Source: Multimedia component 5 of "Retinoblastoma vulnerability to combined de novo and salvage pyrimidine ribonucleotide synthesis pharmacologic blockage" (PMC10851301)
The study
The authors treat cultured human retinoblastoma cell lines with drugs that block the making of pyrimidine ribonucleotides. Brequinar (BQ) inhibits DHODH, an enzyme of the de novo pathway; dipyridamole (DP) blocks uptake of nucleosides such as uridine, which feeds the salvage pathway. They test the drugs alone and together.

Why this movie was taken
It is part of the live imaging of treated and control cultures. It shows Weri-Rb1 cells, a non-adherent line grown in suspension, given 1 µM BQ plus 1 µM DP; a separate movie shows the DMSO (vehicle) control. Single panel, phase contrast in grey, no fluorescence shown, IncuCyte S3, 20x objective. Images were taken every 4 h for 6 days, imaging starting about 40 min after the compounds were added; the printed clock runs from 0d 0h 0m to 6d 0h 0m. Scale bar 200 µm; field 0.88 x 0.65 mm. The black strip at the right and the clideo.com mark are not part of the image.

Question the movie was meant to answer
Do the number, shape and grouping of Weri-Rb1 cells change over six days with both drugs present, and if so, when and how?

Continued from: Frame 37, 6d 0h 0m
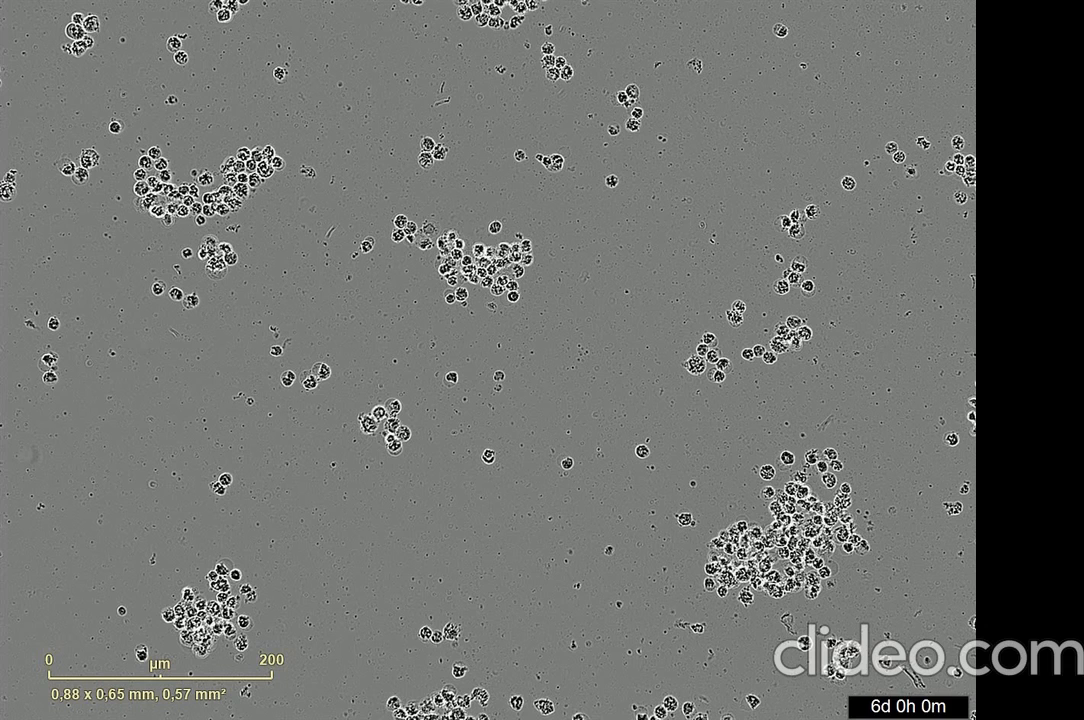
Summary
Weri-Rb1 cells need pyrimidines for RNA, DNA, membrane lipids and glycosylation. Brequinar blocks their synthesis and dipyridamole restricts nucleoside uptake, so nucleotide pools should run down, although nothing here measures them. At 0d the cells were mostly knobbly and refractile, as singles, pairs and short chains. Through about 2d they kept that form while chains met, stuck, folded and broke, probably carried by moving medium, giving fewer but larger aggregates, much as in the vehicle culture. From 2d 8h to 2d 12h cells at clump rims came apart into smooth, separately outlined spheres; by 3d 4h this was general, with coarse, dark interiors and many clear sacs. Fine debris rose above the vehicle level from about 2d 12h and ended about ninefold above its start. From 3d 16h to 6d small groups kept their cell number and the large masses grew still until the plate was shifted at the end. This suggests reserves that buffer the block for two days, then halted growth and slow, piecemeal breakdown. Death and cell-cycle stage were not measured.

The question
The movie answers most of this when set beside the vehicle movie. Grouping changes first: scattered cells and short chains (0d) become long chains and networks (1d 4h), then clumps (2d), in both cultures. With the drugs the clumps then loosen into masses of separate cells (from 2d 12h, clear by 3d 16h, still so at 6d), whereas vehicle clumps stay compact and fuse into large masses. Shape changes between about 2d 8h and 3d 16h, when knobbly, tightly joined cells become smooth, round and sac-bearing; vehicle clumps do not convert. Number does not visibly rise: the cells cover about 16% of the field at 0d and at 6d, while vehicle cover goes from 18% to more than 25% by 5d 20h, most of that after 3d 12h. Area undercounts stacked cells, and one likely division near 1d 20h shows that a modest early rise cannot be excluded. The change goes with the treatment, but one field per condition is shown, and whether both drugs are needed requires the single-drug cultures.

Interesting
1. Sac-bearing cells stay whole for many hours, one from 1d 0h to at least 2d 12h, yet debris builds up around them. The cells may die slowly, shedding small pieces without bursting. I am confident of the sacs and the debris, less so of their cause; vehicle cells also carry some sacs, so the sac is not specific to the drugs, and late drug precipitate could add specks. Annexin V, a membrane-impermeant dye and a caspase reporter would test this; uridine (which dipyridamole would hinder) or orotate in a form cells can take up should rescue if DHODH block is responsible.

2. Each cell converts fast but at its own time: an isolated knobbly pair turned smooth and coarse within eight hours, after 3d 12h, a day after its neighbours. Reserves or cycle stage may set the timing. I am fairly sure of the change and am guessing the cause. Real shrinkage is not established, because isolated vehicle cells also trend small as larger ones join clumps. Tracking single cells with a FUCCI cell-cycle reporter, with UTP and CTP measured in parallel samples, would test it.

3. Flexible chains give way to loosely packed spheres that still hold together, while vehicle clumps stay tight. Failing glycosylation could weaken adhesion, or rounding alone could reduce contact area. I am confident of the loosening. Surface N-cadherin and lectin staining, plus gentle shear tests against vehicle, would help separate these.

